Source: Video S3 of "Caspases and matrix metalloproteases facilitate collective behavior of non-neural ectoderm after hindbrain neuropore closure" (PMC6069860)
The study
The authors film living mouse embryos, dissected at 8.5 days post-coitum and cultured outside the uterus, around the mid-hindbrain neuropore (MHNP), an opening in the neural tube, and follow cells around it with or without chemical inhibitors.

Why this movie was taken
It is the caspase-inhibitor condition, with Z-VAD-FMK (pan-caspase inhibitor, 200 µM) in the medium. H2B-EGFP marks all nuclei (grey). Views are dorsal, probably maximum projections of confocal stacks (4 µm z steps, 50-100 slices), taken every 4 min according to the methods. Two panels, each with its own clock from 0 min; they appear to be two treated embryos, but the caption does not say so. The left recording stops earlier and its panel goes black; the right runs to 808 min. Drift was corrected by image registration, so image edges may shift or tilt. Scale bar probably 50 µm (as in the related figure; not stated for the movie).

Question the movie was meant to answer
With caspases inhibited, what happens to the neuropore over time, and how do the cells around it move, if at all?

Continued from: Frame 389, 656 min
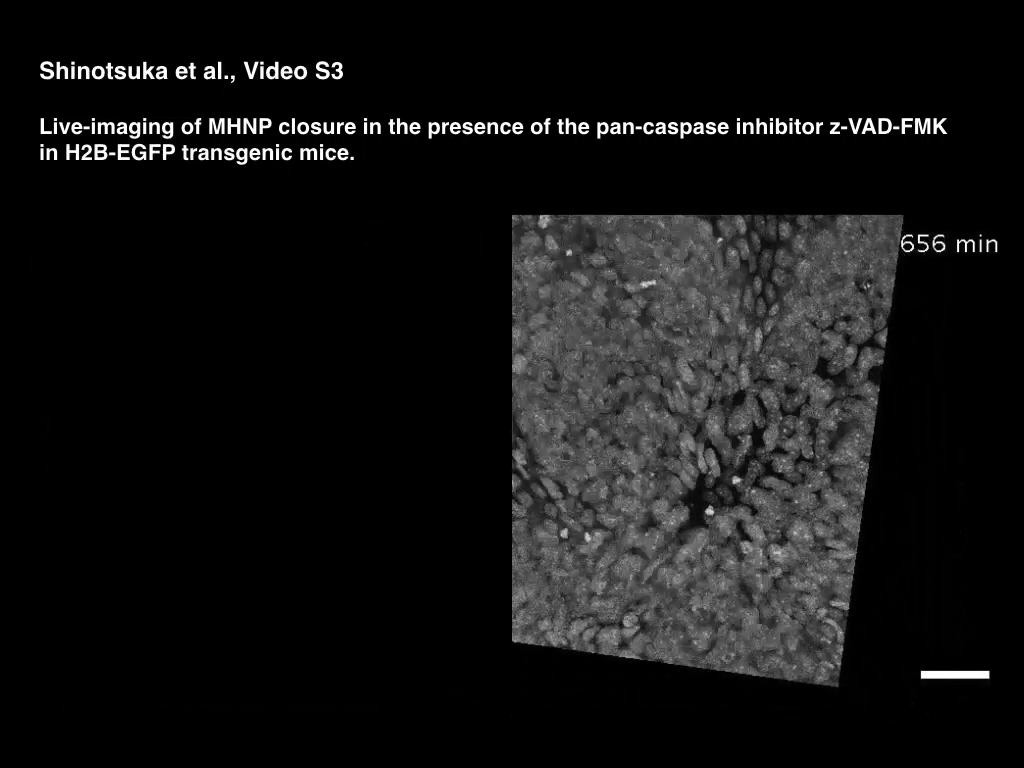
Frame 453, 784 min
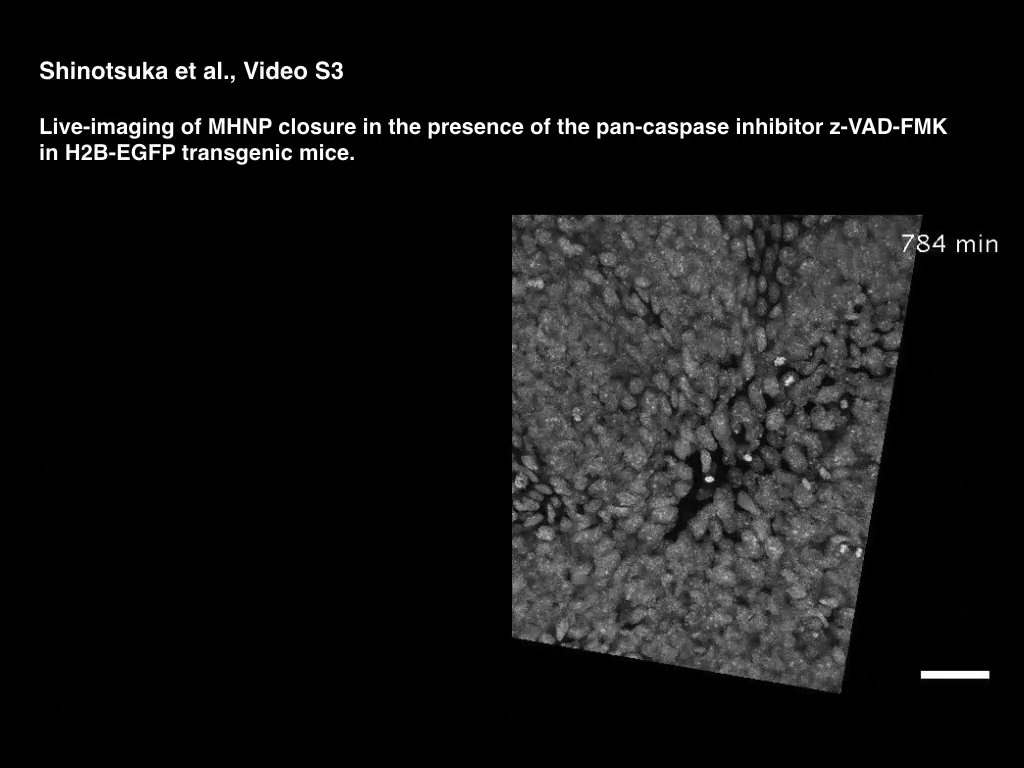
Under Z-VAD-FMK, the pocket in the seam lengthens instead of filling in. From about 700 min it extends to one side as a slanting cleft, roughly 60 µm long by 784 min (if the bar is 50 µm). The long nuclei beyond that end become less distinct, leaving plumper ones at the rim, while a dim nucleus still lies beside a compact body within the cleft. The inward-pointing cells have therefore not closed the pocket. Nuclei have probably separated beneath an unlabelled covering, but a local reopening is now harder to exclude. Farther along the midline, aligned nuclei hold their places, so the seam has not come apart generally.

The two compact bodies persist about 30 µm apart, again consistent with slow clearance.

Flanking cells keep dividing: beside the seam, clumped chromatin at 744 min, a plate at 760 min and a pair about 16 µm apart at 784 min probably mark one cell passing from prometaphase to anaphase. Another paired figure appears next to the pocket at 744 min, so division reaches its rim.

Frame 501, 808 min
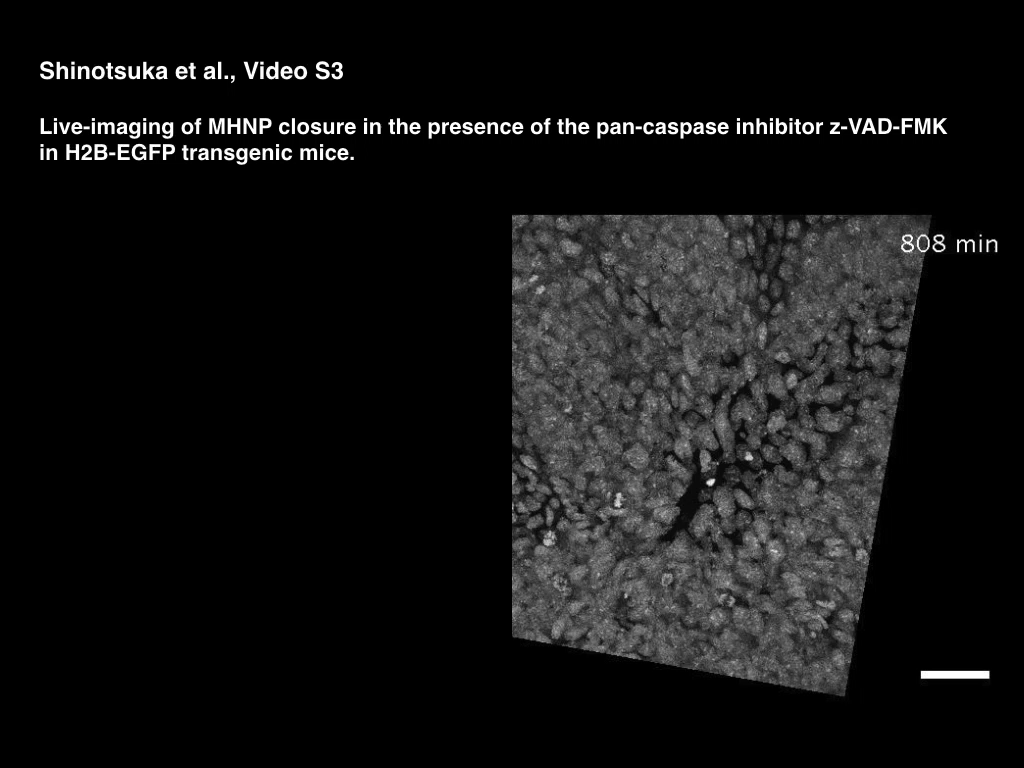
The embryo ends its recording at 808 min with the rims still joined along most of the seam under Z-VAD-FMK and the slanting cleft unresolved. Over these 24 min the cleft keeps roughly its length. Beyond it, dark crevices between long nuclei along the seam become clearer, suggesting that cells there continue to separate or lie beneath unlabelled tissue. The two compact bodies persist, so their clearance is still slow.

The dividing cell beside the seam finishes mitosis: its two bright plates become broader and dimmer by 800 min and nearly match neighbouring nuclei by 808 min, as daughter chromatin decondenses. In the opposite flank, clumped chromatin at 800 min becomes an elongated bright figure, probably a metaphase plate.

Overall, the wide opening and the narrow slit were both drawn together despite the inhibitor, with rim cells elongating toward the gap and then partly rearranging along the midline. Whether the seam fully sealed, whether caspases were fully blocked, and how speed compares with untreated embryos cannot be judged from this movie.

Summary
The mid-hindbrain neuropore closes as a thin roof, led by surface ectoderm, spreads across the gap from its rims [PMC8126771]. H2B-EGFP reports only the nuclei in this process. In Z-VAD-FMK, the large neuropore, about 220 µm long at 0 min (if the bar is 50 µm), first widened slightly until about 20 min, then shortened to about 100 µm by 136 min. Its rims approached from the sides while its corners advanced, and nuclei bridged it by about 224 min. The other embryo's narrow slit shrank to a crevice by 264 min and largely filled by about 330 min.

Rim nuclei elongated toward the gap, probably as tension or crawling drew their cells inward. Along much of the seam they became shorter and less ordered by 392-520 min, but around the spot that closed last they kept pointing inward to the end. A pocket there broadened from about 456 min, lengthened into a slanting cleft by 784 min and remained at 808 min. Flanking cells kept dividing. The slit's record ended by 556 min.

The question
Partly answered. With the inhibitor present, both openings narrowed until the rims lay together: compare 0, 136 and 264 min. Rim cells did move. Their nuclei advanced with the rims, elongated toward the gap, converged at its last part and later partly rearranged along the midline (264-520 min).

This movie has no untreated embryo, but the study's control H2B-EGFP movie shows similar inward-pointing nuclei. Two wide control pores halved by about 35-45 min and fell below a tenth of their area by about 120-150 min; the treated one took about 95 and 190 min, the lag arising early. In the study's caspase-sensor movie, treated and control pores closed at similar times, so these few embryos show no consistent slowing. There the sensor signal rose much less with the drug, so caspases were strongly but perhaps not completely inhibited.

Complete sealing is not shown. The larger seam kept nucleus-free pockets and a cleft at 808 min, which could be unlabelled covering tissue or a local opening. Control seams also kept small nucleus-free pockets when their recording stopped at 476 min.

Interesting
Compact bright bodies formed at the seam and in the slit's flank; two at the seam persisted to 808 min. Scattered small bright fragments multiplied about threefold in the wide control pores' tissue by 476 min but stayed sparse here, as expected if caspase-driven fragmentation is reduced. The bodies could be caspase-independent deaths, incompletely inhibited apoptosis or trapped debris. Persistence is clear; identity is uncertain. Cleaved-caspase-3 staining, a membrane-integrity dye and a macrophage marker, with vehicle controls, would separate these.

A small bright body crossed the seam at almost 3 µm per min (520-556 min). Its steady course favours a migrating cell, perhaps a phagocyte; the track is firm, the identity a guess. A macrophage reporter would test it.

The pocket became a cleft after about 700 min while the midline beyond held. The seam may have a local weak point, with surrounding cells still under tension, or nuclei may have parted beneath intact ectoderm. Lengthening is fairly sure, reopening is not. E-cadherin staining with optical sections, a tracer applied outside and laser cuts beside the pocket would test sealing and tension, with untreated embryos filmed equally long showing whether it is drug-related.

